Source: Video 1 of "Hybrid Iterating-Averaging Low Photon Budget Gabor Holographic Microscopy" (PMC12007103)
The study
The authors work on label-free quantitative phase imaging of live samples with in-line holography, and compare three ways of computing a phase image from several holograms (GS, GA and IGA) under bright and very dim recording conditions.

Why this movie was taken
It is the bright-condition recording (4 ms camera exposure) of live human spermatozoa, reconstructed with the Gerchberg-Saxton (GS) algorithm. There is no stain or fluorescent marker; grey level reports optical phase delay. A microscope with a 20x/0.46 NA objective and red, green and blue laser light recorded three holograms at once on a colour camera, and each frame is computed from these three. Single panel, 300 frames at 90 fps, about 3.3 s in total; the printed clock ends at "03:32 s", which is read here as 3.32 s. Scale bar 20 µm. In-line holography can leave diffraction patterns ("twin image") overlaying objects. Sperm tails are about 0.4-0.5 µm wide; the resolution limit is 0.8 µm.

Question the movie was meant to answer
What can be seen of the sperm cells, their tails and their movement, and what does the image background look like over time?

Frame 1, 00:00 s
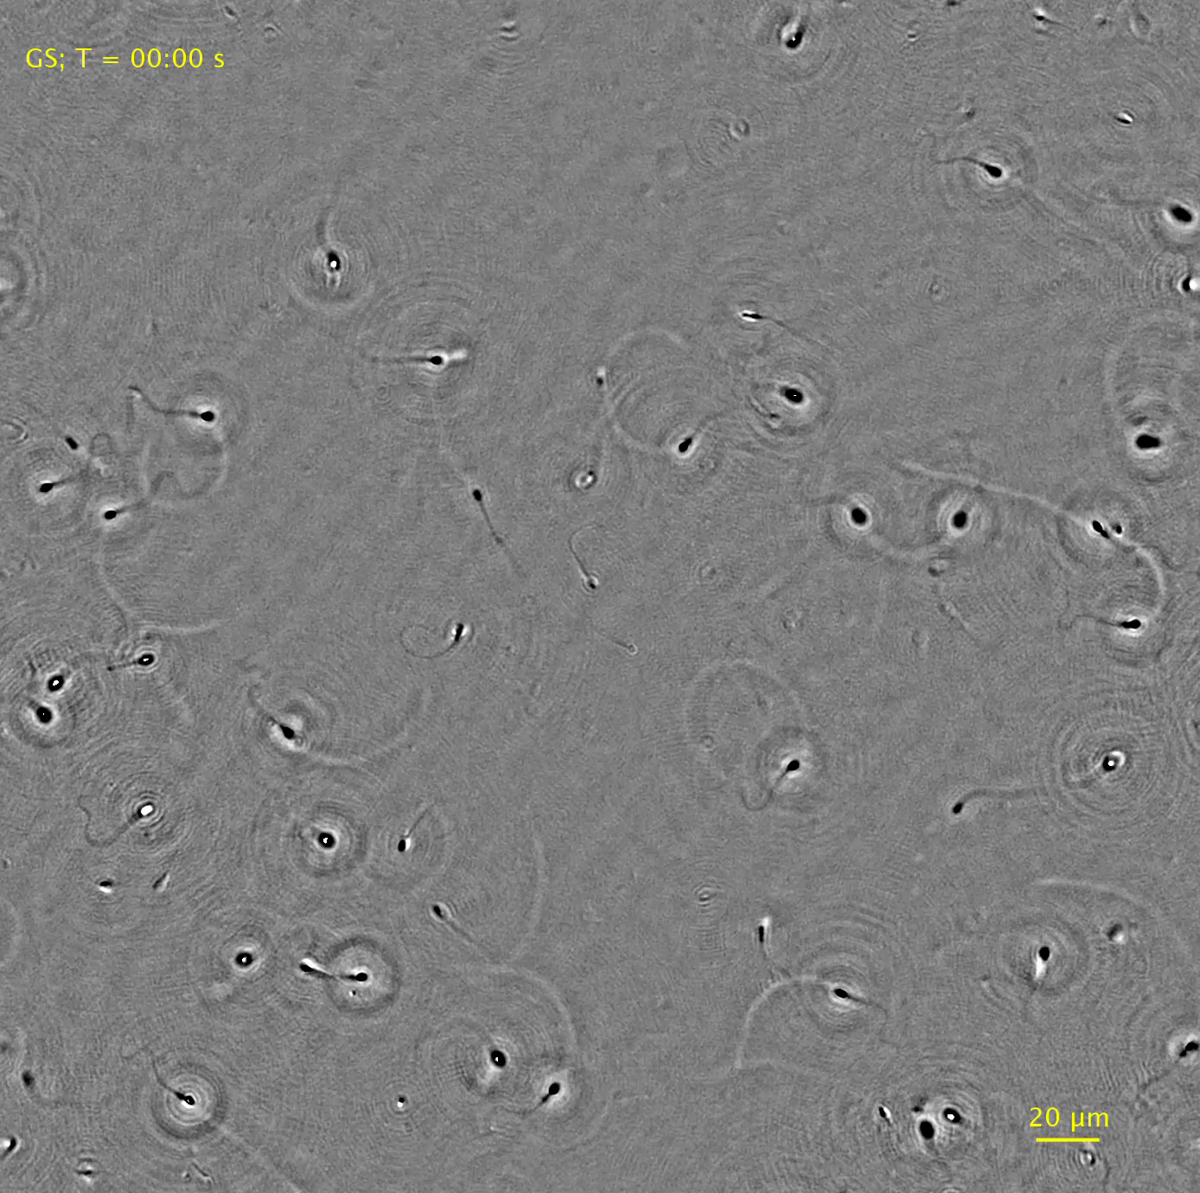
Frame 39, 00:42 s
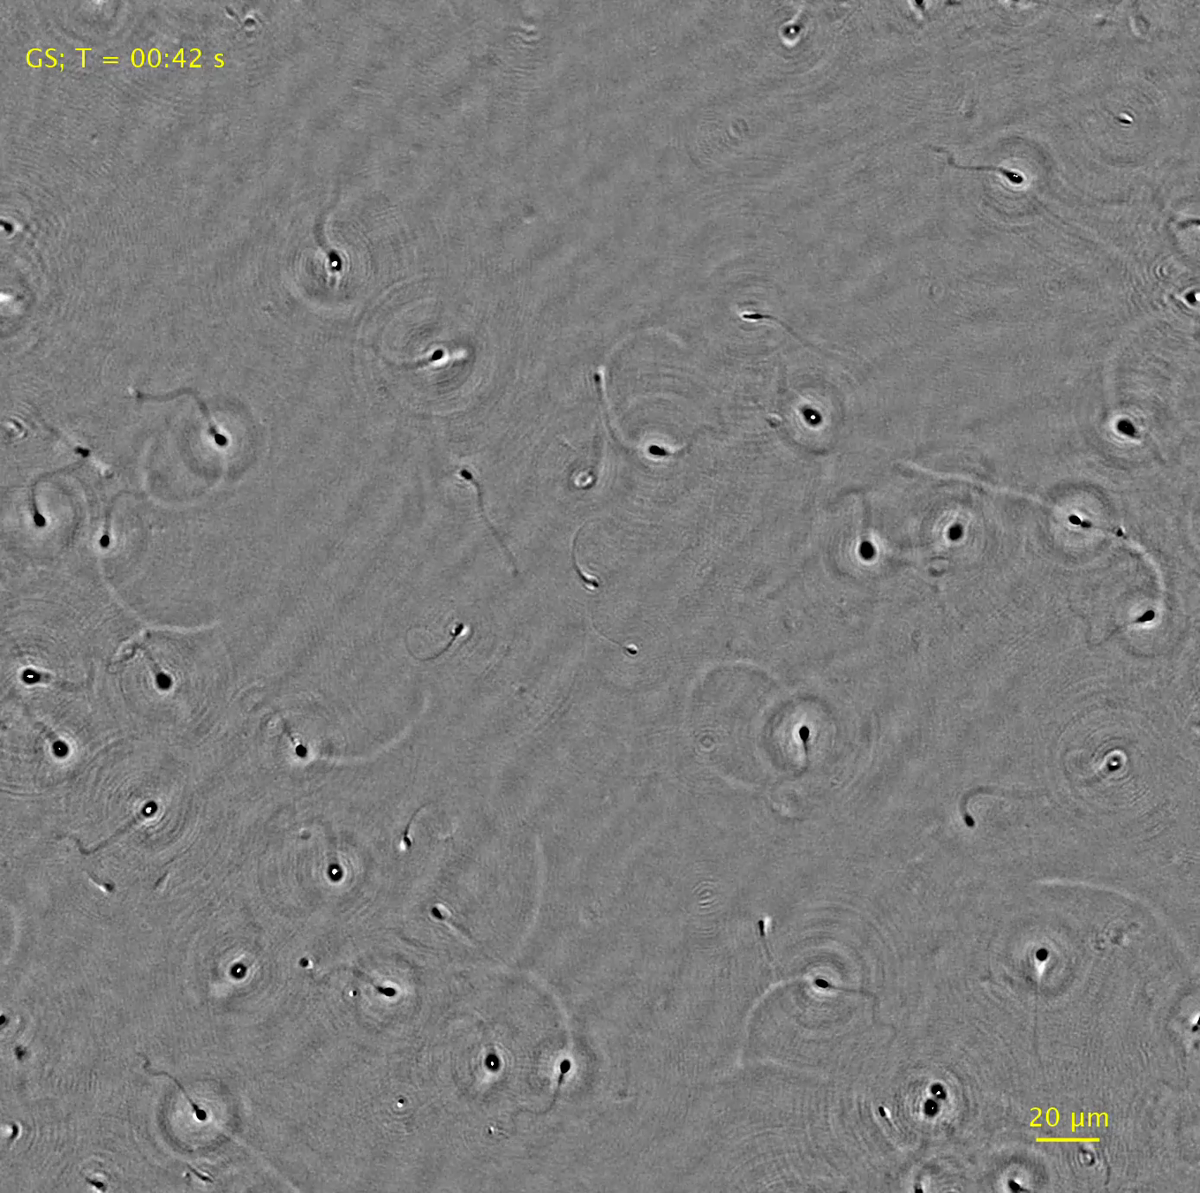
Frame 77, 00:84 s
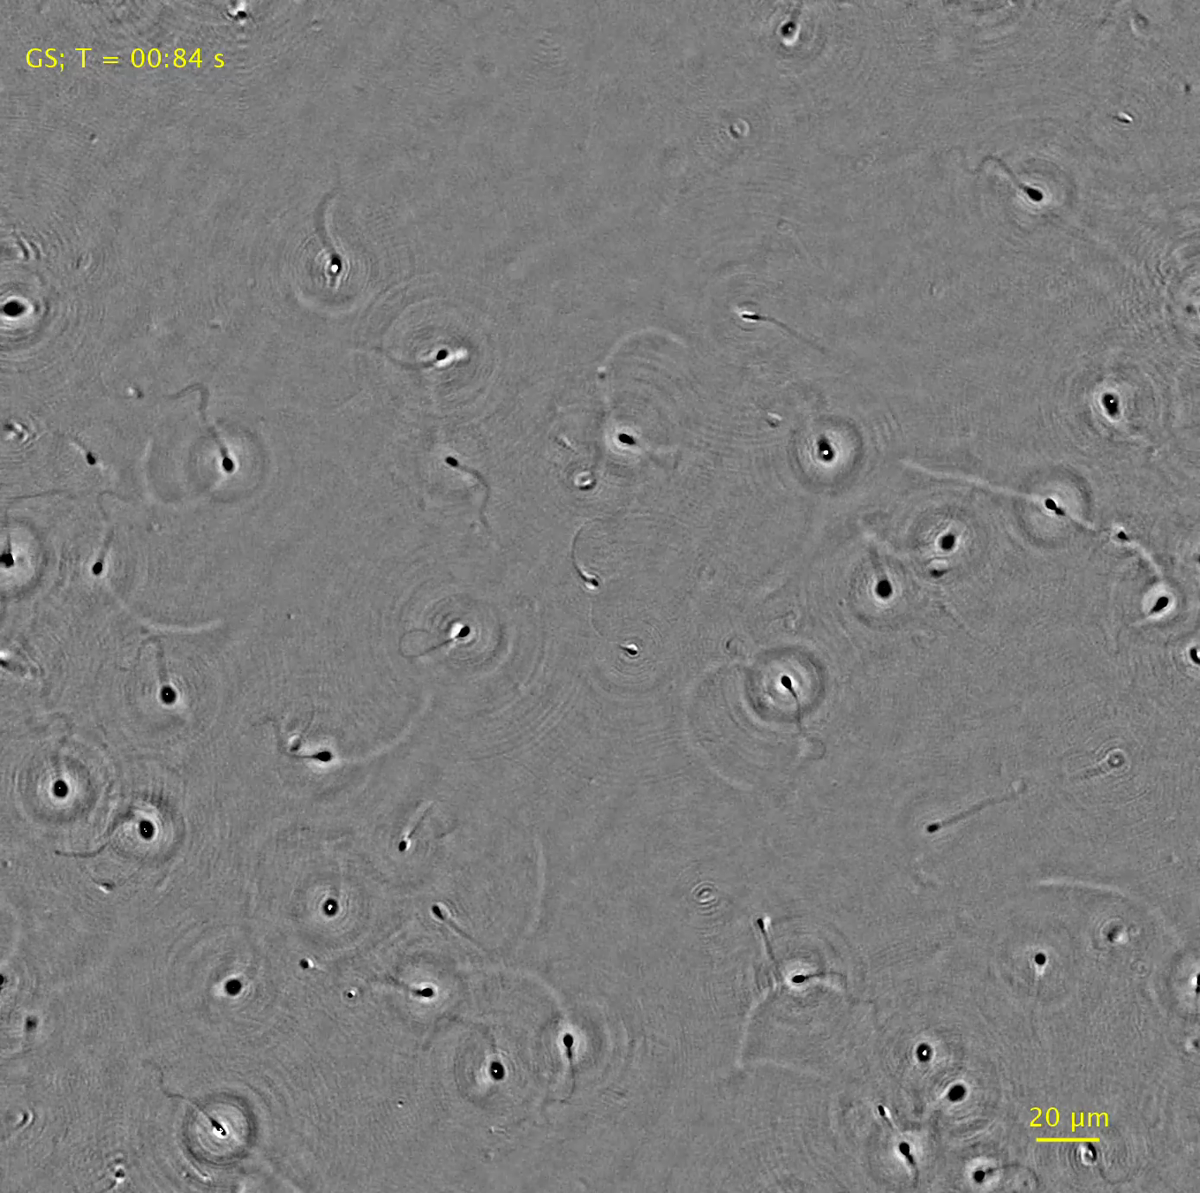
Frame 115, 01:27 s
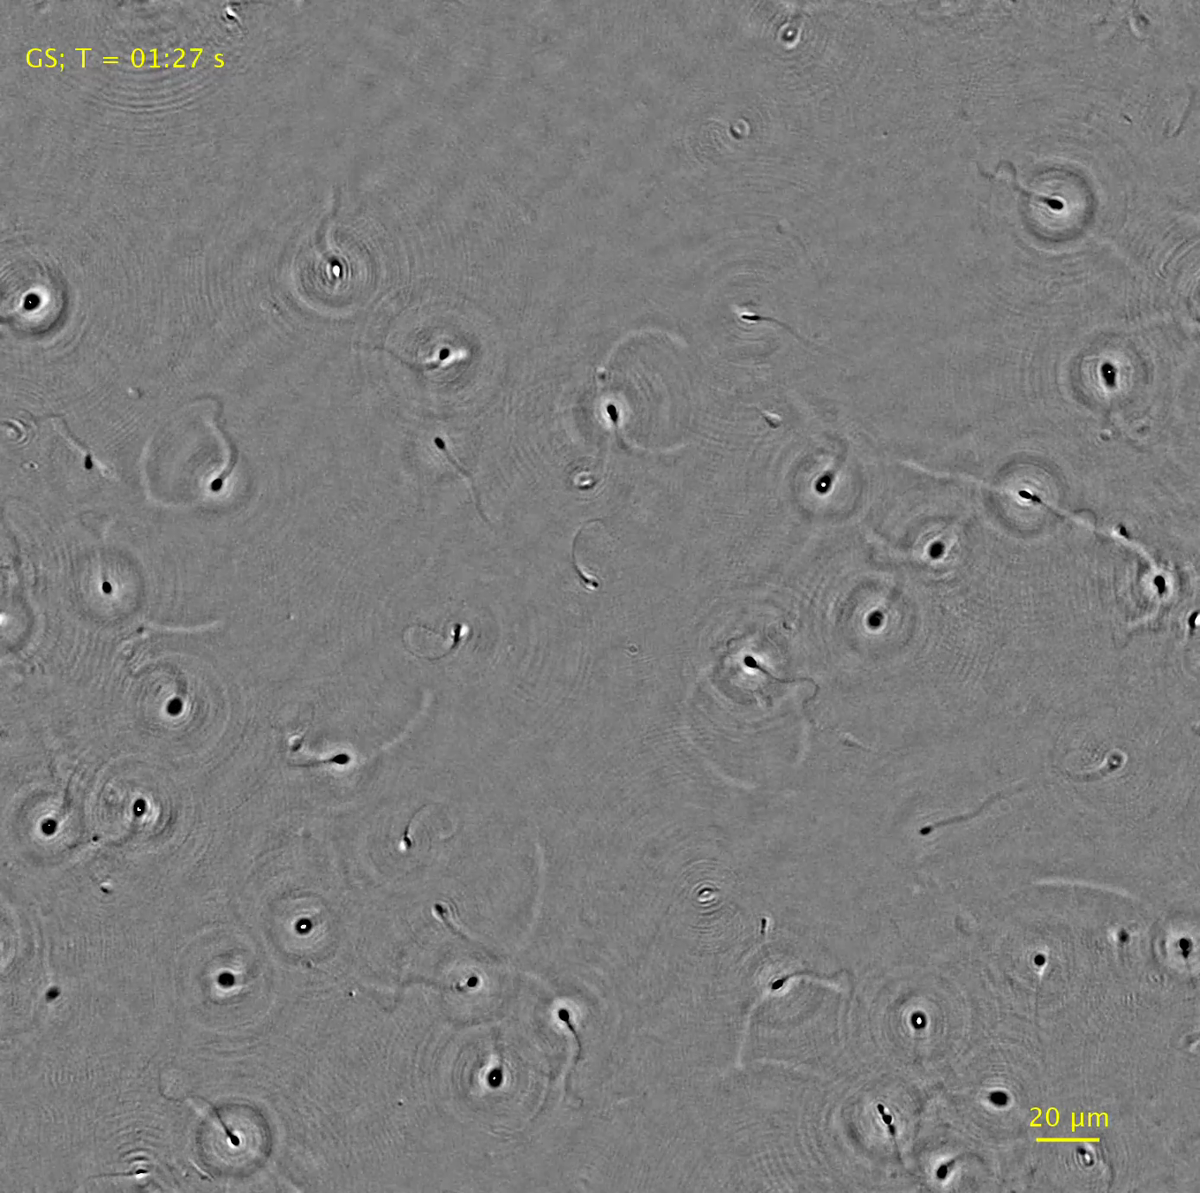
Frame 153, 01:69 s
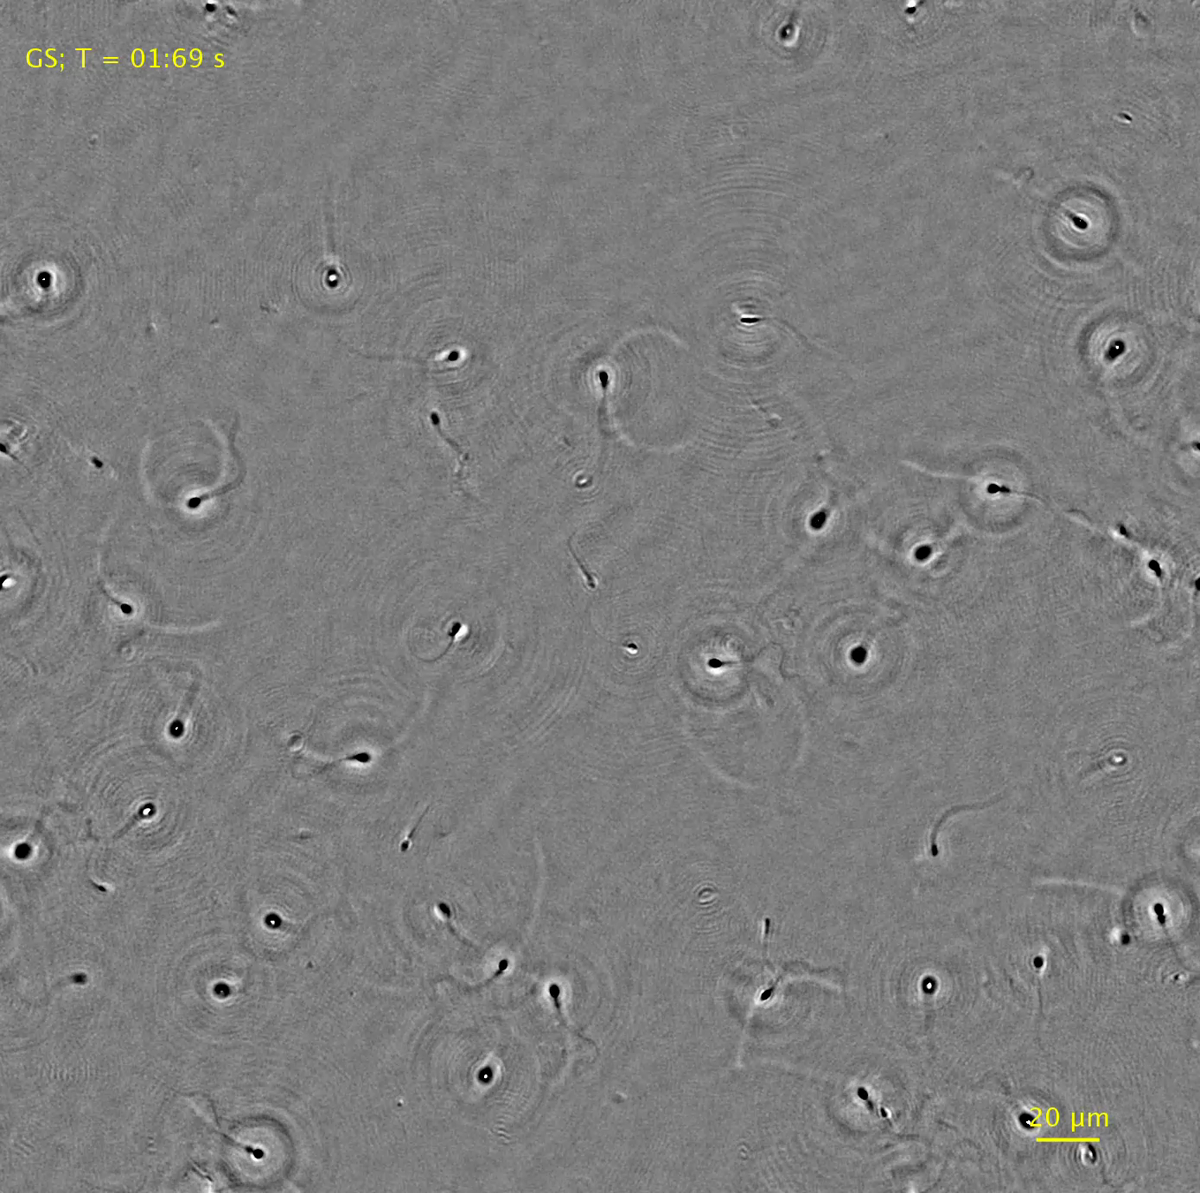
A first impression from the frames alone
Turning sense may sort by depth: blurry heads tend to circle clockwise. Neighbouring sperm hold opposite turning senses for seconds. The large dark blurry heads right of centre (the two that converge, the one beside them, and one near the right edge) all bend clockwise, while the sharper fast cell below them turns counterclockwise. My summary measured median dark head areas of about 15 against 9 µm² for 11 clockwise and 8 counterclockwise cells. If cells swim along opposite chamber walls with the same intrinsic handedness, they would appear to turn opposite ways from above; that is inference. The central and left-side circlers are exceptions, so some cells may instead carry individual waveform asymmetry of either sign.

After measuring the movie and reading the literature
Blurry and sharp sperm tend to circle oppositely
In one film of human sperm, 10 of 11 smoothly turning blurry cells circle clockwise while 11 of 16 sharp ones circle counterclockwise, which would fit cells of one handedness swimming along opposite chamber walls, although the cells' depth was inferred and not measured directly.

The depth claim lacks its decisive test: raw holograms and chamber depth are not available, and an all-cell refocusing test returned nothing. What follows separates the turning bias, which is seen, from the depth, which is inferred.

Many sperm in this film swim on arcs, and neighbours often turn opposite ways. I tracked the heads and measured signed turning. The four blurry heads named by the first reader all turn clockwise. Head size alone sorts turning weakly: median 14.5 um2 in clockwise and 10.4 in counterclockwise smooth circlers, p=0.057, and p=0.33 without the smoothness rule.

Diffraction rings, strongest in the GA version of the recording, gave two classes that agree between halves of a track (r=0.97). Among smooth circlers 10 of 11 blurry cells turn clockwise and 11 of 16 sharp cells counterclockwise (p=0.005). Two clockwise cells lie between the classes; without them the counts are 9 of 10 and 11 of 15. There is no graded relation between ring scale and curvature (p=0.11). Field position does not explain the split.

The one independent recording, in low light, has the same direction: 4 of 5 and 9 of 11 in its first part (p=0.036), then 4 of 7 and 9 of 13 (p=0.36). It jumps between frames 119 and 120 although its clock runs on, and the parts may share cells.

Are the classes depths? Simulation reproduces the blurry class with a small head 12 um out of focus. A large head in focus mimics it in the standard ring window, but not over four windows. Refocusing sixteen chosen cells was mostly uninformative: fourteen peaked at zero and two blurry ones near -15 um; weaker side peaks and sharper tails in the sharp class were judged by eye. Depth is therefore likely, not shown.

If the depths are the chamber walls, one handedness would look opposite from above at floor and ceiling. Unless the picture is mirrored, both biases are clockwise from the glass side, as reported for human sperm near one wall; human sperm also roll in one sense at both surfaces. The five clockwise sharp cells need individual asymmetry or the other head face up, as in mouse sperm; neither was tested.

The source paper's Fig. 6, Fig. 1, text passages and supplement do not discuss swimming direction. The result is a small quantitative case of expected biology.

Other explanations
1. Head size or face, not depth, sets the ring class (about 0.22). For: the simulated size bias above; head face fixes turning sense in non-rolling mouse sperm (PMC4354980). Against: the four-window ring pattern fits defocus better; within the sharp class head area does not sort turning (CW 9.3, CCW 10.2 um2, p=0.33). Which face was up was not tested.
2. Each cell has its own asymmetry of either sign and the split is chance (about 0.15). For: 5 of 16 exceptions; later low-light part p=0.36; no graded relation; the smooth-circler rule was set after seeing the paths. Against: p=0.005 and, for all movers, p=0.004 in the main recording; same direction in the second.
3. Drift, flow or field position (<0.03). Against: opposite-turning neighbours, no x,y dependence, stationary cells stay put.
4. Pale arcs as biological trails: rejected as inferred residue of the averaged-frame subtraction described in the supplement.

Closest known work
Nearest: PMC4667638 (passages opened): human sperm within 1 um of glass prefer clockwise seen from below (56-75 %, rising with viscosity), bull counterclockwise. Same: an imperfect turning bias at a wall. Differs: viscous media, one wall.
PMC8249298 (passages opened): human sperm roll in one sense at upper and lower surfaces (10 and 8 cells). Differs: rolling, not path turning.
PMC4354980 (passages opened): head face fixes CW or CCW in non-rolling mouse sperm.
PMC8387022: infrequent rolling flips bovine sperm between CW and CCW. PMC4031982: chirality gives human sperm sideways drift in flow, observed at lower and upper walls. PMC9502204: conserved CW path chirality in mouse. All opened as passages. PMC6023239: abstract only.
Left as new: counts of opposite path turning for two focus classes in one field of human semen (27 smooth circlers). No opened passage gives this; the older work cited there (Woolley) was not opened.

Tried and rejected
Head area alone: p=0.33, 0.057 in smooth circlers, 0.16 and 0.30 in the low-light parts. Graded q-curvature relation: not significant in any of three sets. GS rings: too suppressed, so GA was used. Speed (24.7 vs 21.9 um/s) and |curvature| (0.052 vs 0.046 per um) were similar between classes, not tested. Absolute depth: not claimed, since some simulated heads made the estimate jump. Refocusing peak: 0 for 14 of 16 cells. All-cell refocusing on IGA: no output. Pooling the recordings gives small p values but the pool may contain repeated cells, so it is not used.

